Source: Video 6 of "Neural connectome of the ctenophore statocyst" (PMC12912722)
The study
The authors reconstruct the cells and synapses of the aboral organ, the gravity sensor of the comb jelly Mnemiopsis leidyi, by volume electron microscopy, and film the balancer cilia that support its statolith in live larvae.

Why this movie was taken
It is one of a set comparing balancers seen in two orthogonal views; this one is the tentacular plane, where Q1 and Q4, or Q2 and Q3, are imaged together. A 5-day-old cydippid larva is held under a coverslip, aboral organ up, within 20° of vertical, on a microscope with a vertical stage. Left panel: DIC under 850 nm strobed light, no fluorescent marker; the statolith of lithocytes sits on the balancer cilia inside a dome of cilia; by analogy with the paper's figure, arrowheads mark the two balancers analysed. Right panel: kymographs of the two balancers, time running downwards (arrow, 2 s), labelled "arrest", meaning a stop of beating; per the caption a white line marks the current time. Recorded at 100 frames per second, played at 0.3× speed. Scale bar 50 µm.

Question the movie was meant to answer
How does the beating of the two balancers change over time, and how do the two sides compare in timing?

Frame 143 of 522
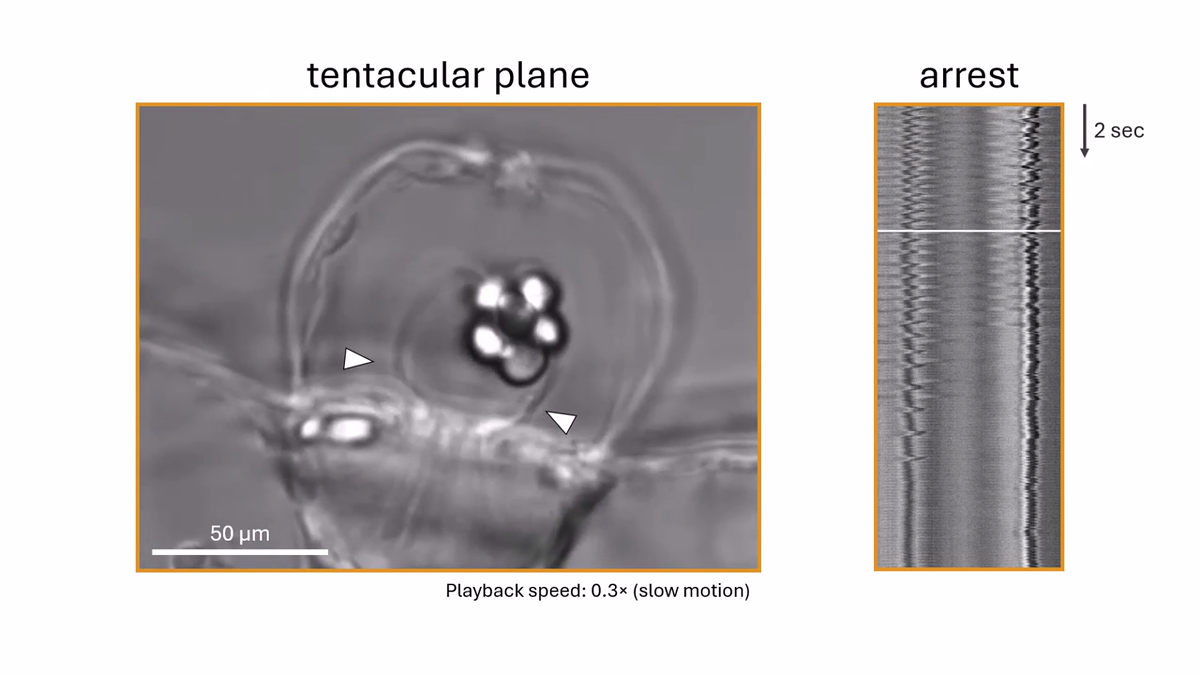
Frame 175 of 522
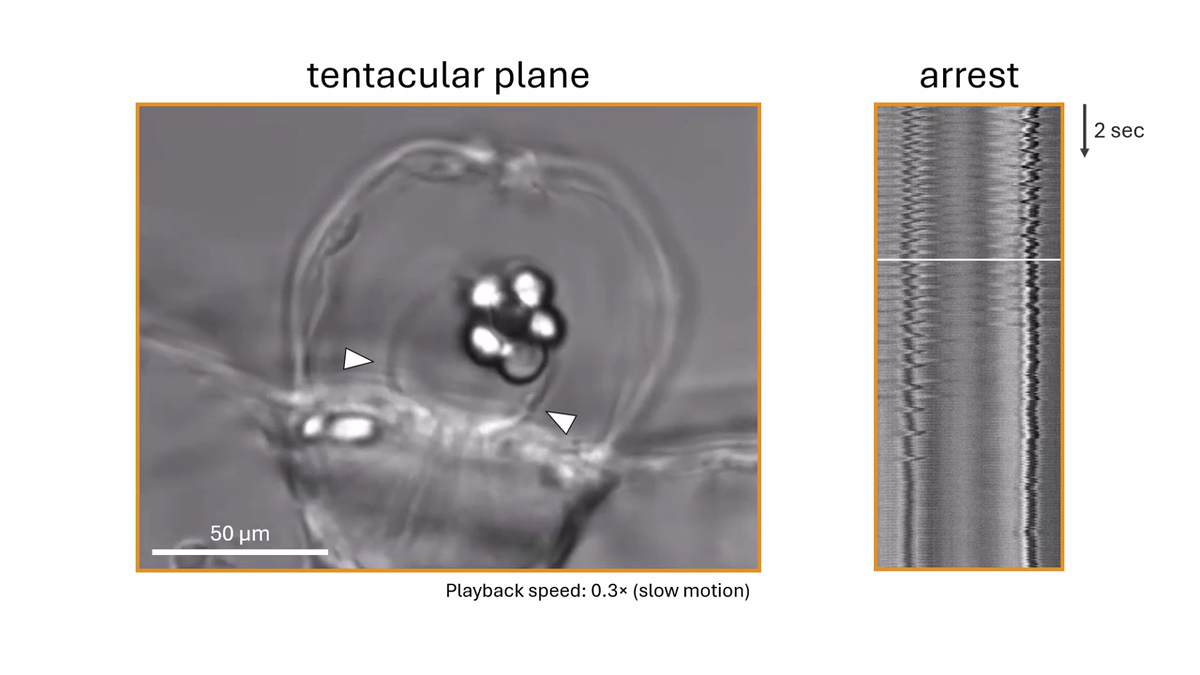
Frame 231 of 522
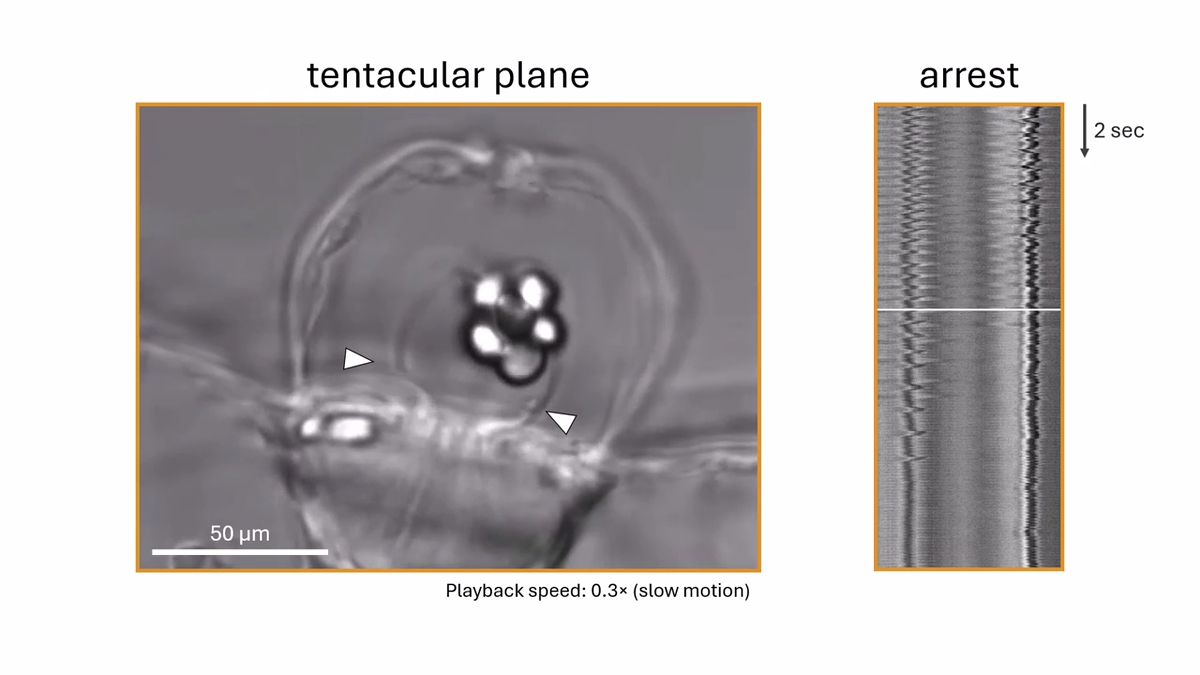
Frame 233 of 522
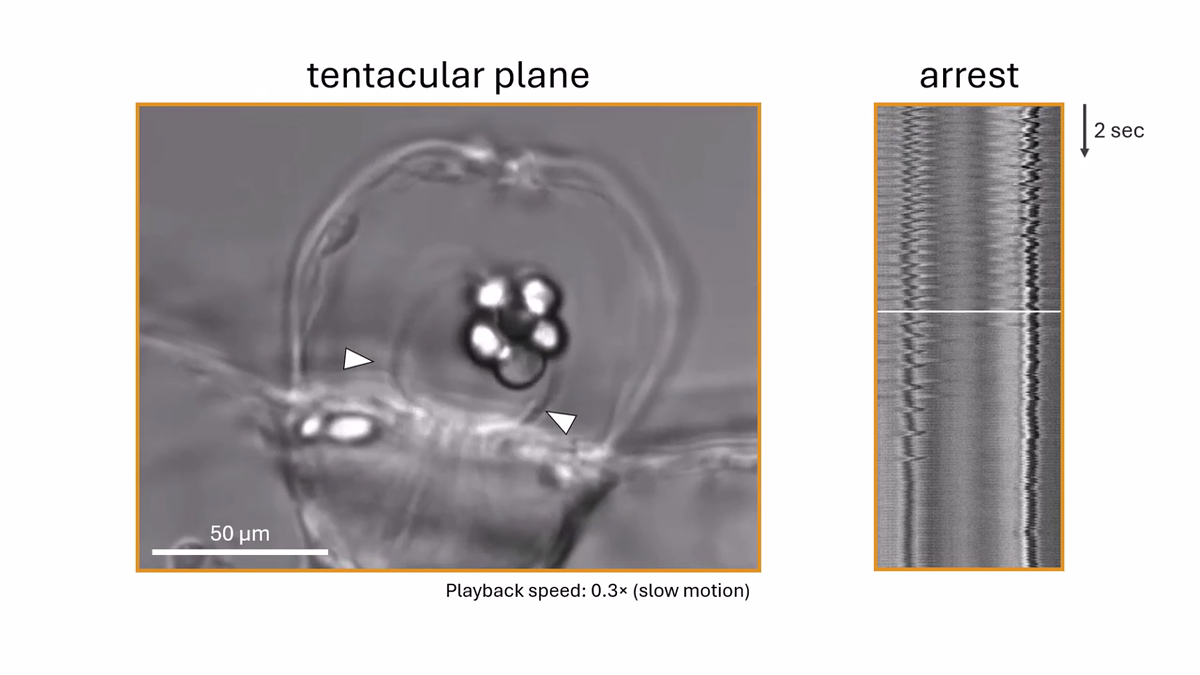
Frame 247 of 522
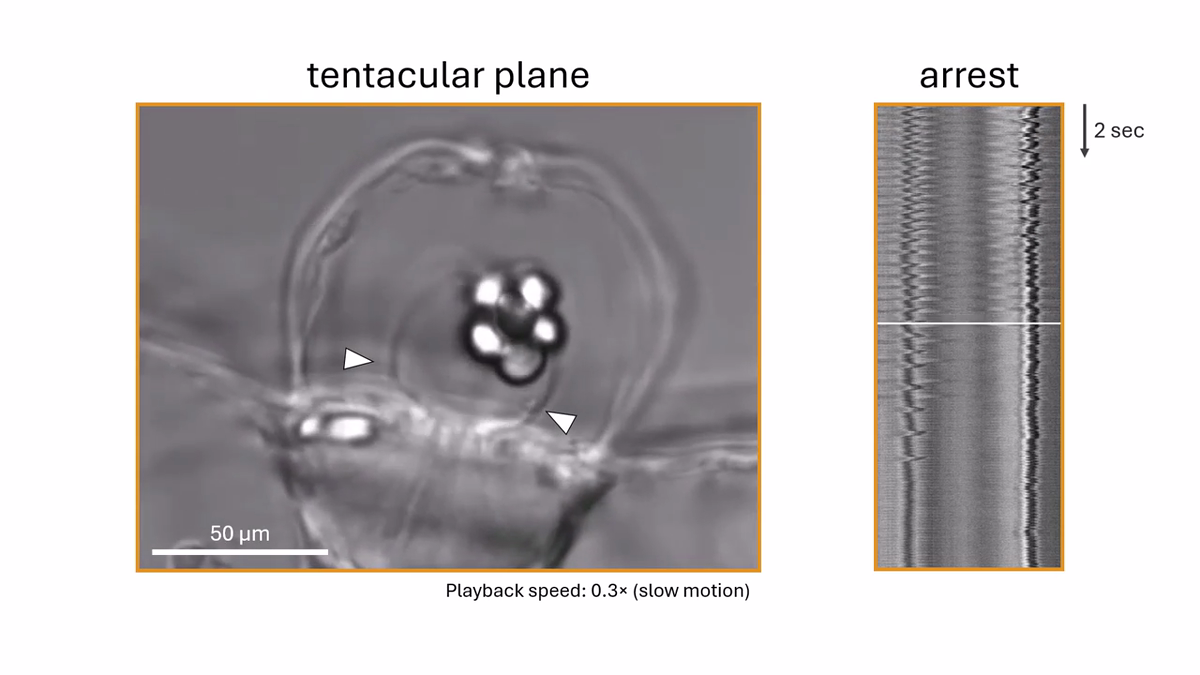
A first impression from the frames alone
One balancer stops about 250 frames before the other, in the same organ. Seen: the loaded balancer makes its last large stroke near frame 149, with only one reduced attempt after it. The freer balancer keeps making full strokes until about frame 399. Inference: a single simultaneous stop signal does not explain this unless the two sides differ greatly in sensitivity. Known from the paper: one nerve-net neuron spans all quadrants and smaller ones pair Q1–Q2 and Q3–Q4, so this plane pairs balancers that share only the large neuron. Unequal loading could also explain the gap.

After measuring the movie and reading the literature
Two balancers stop 2.5 seconds apart
In the one arrest filmed here, the two marked tufts of cilia in a comb jelly's gravity organ stop beating about 2.5 seconds apart, a side-to-side delay that the source paper already reports; blurred sources behind them, perhaps the other two tufts, go quiet at intermediate times.

What cannot be tested comes first: no neuron was recorded or silenced, load was not measured, and only one tentacular arrest can be viewed. The cause of the lag is therefore inference throughout.

Comb jellies sense gravity with a statolith resting on four tufts of cilia, the balancers. This movie shows two of them, across the tentacular axis, as beating stops. The balancer nearer the statolith makes eight full strokes, the last at frame 147, then small twitches until about 225. The other makes thirty, slowing from about 10 Hz to one stroke every 28 frames, and stops after 397. The lag is 2.5 s at 100 frames per second, or 1.7-2.3 s if twitches count. Drift and repeated frames do not explain it. The printed "2 sec" arrow marks playback time, about 60 frames in 4 of 4 movies.

In the one sagittal arrest movie both sides stop within about 0.1 s. In the one tentacular re-beat movie the sides start 0.04 s apart if the first left-side movement is counted, but 0.47 s apart by the first clear left stroke.

The source paper reports this finding. It states a tentacular arrest offset of up to 2.16 s, plots it in Figure 4D and attributes it to separate small neurons for each side, drawn in Figure 5. The first reader's idea is thus the authors' own. Unequal load remains a serious rival: the early-stopping balancer lies by the statolith and beats at half the rate. So does a shared inhibition with unequal sensitivity, and Figure 3 shows unequal wiring, 14 and 15 synapses on one side, 2 and 3 on the other.

One lead is not in the passages I read. A blurred source on each side goes quiet at frames 247 and 326. Their spatial patterns recur in held-out early events, r = 0.89 and 0.90, and Figure 3B shows two balancers overlapping on each side in this view. If these are the rear balancers, all four stop in sequence, and mates sharing a small neuron stop 0.7-1.0 s apart, unlike the paper's synchronous pairs. Several results weaken this. Blind decomposition did not isolate the blurred sources, the left two are partly phase-locked early, and the sagittal movie and figure show pairs stopping together. I give it 30%.

Verdict: a real observation, already published by the authors, with a weak lead from one arrest in one larva.

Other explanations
1. Unequal load, about 30%. For: the statolith sits near the early-stopping balancer, which already beats at half the rate of the other; the paper itself says load may differ between planes. Against: larvae were selected within 0-20 degrees of vertical. Which balancer bears more load was not measured, so 'loaded' and 'freer' are the first reader's inference.
2. A common, gradually rising inhibition with different sensitivity per balancer, about 20%. For: left strokes slow from about 10-frame to 28-frame intervals before stopping; the four sources stop in order of beat rate. Against: one event; that order has a 1 in 24 chance at random and was noticed after the fact. The first reader conceded this alternative. Unequal wiring could supply the difference: Figure 3G-H shows 14 and 15 synapses from ANN_Q1Q2 but only 2 and 3 from ANN_Q3Q4 onto their balancers; the quadrants are not identified in the movie.
3. Drift, focus, repeated frames or display: below 3%.
4. For the blurred sources: another part of the same bundle, or a shadow, about 40%. For: left blurred and left focused are partly phase-locked in the first events (sliding R 0.72-0.77), and blind ICA did not cleanly isolate the blurred sources. Against: locking is lost later (R 0.11-0.22 in the last windows), rates differ on the right, and they end at different times.

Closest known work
Nearest: PMC12912722 (the source, opened): same plane, same movie set, same lag and same nerve-net reading. Left as new: only the timing of the two blurred sources.
PMC5531833 (opened, keyword passages): Platynereis larvae have neuron-driven coordinated ciliary arrests; crescent-cell cilia are the exception to synchrony. Similar principle, different animal, no statocyst and no per-quadrant lag in the passages read.
PMC10272528 (opened, keyword passages): nitric oxide donors arrest comb cilia in two other ctenophores; the passages returned do not concern balancers.
Tamm's studies of balancers, cited by the source for load and inclination, did not come up in the open searches and were not read.

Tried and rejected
Went against my reading: (1) blind ICA isolated the right focused train but mixed the left sources and missed the right blurred one; (2) the right-blurred projection is noisy and throws false peaks after frame 346, so its end at 247 rests on the raw patch and kymograph; (3) left blurred and left focused are locally phase-locked early, so the low overall R of 0.19 overstated independence; (4) the right and left blurred raw patches correlate at 0.25-0.60 at best lag, partly after the events have ended, so shared motion contaminates them; (5) right and left blurred phases after frame 150 give R = 0.49 with only 7 events, p about 0.18; (6) the paper's sagittal data and Video 4 contradict asynchronous pair-mates.
Also: a darkest-line tracker failed on the left balancer; Figure 4C stroke intervals do not match this movie, so it is probably another recording; rear balancers could not be tested in Video 4 because the statolith covers them; the first script failed on a missing module.

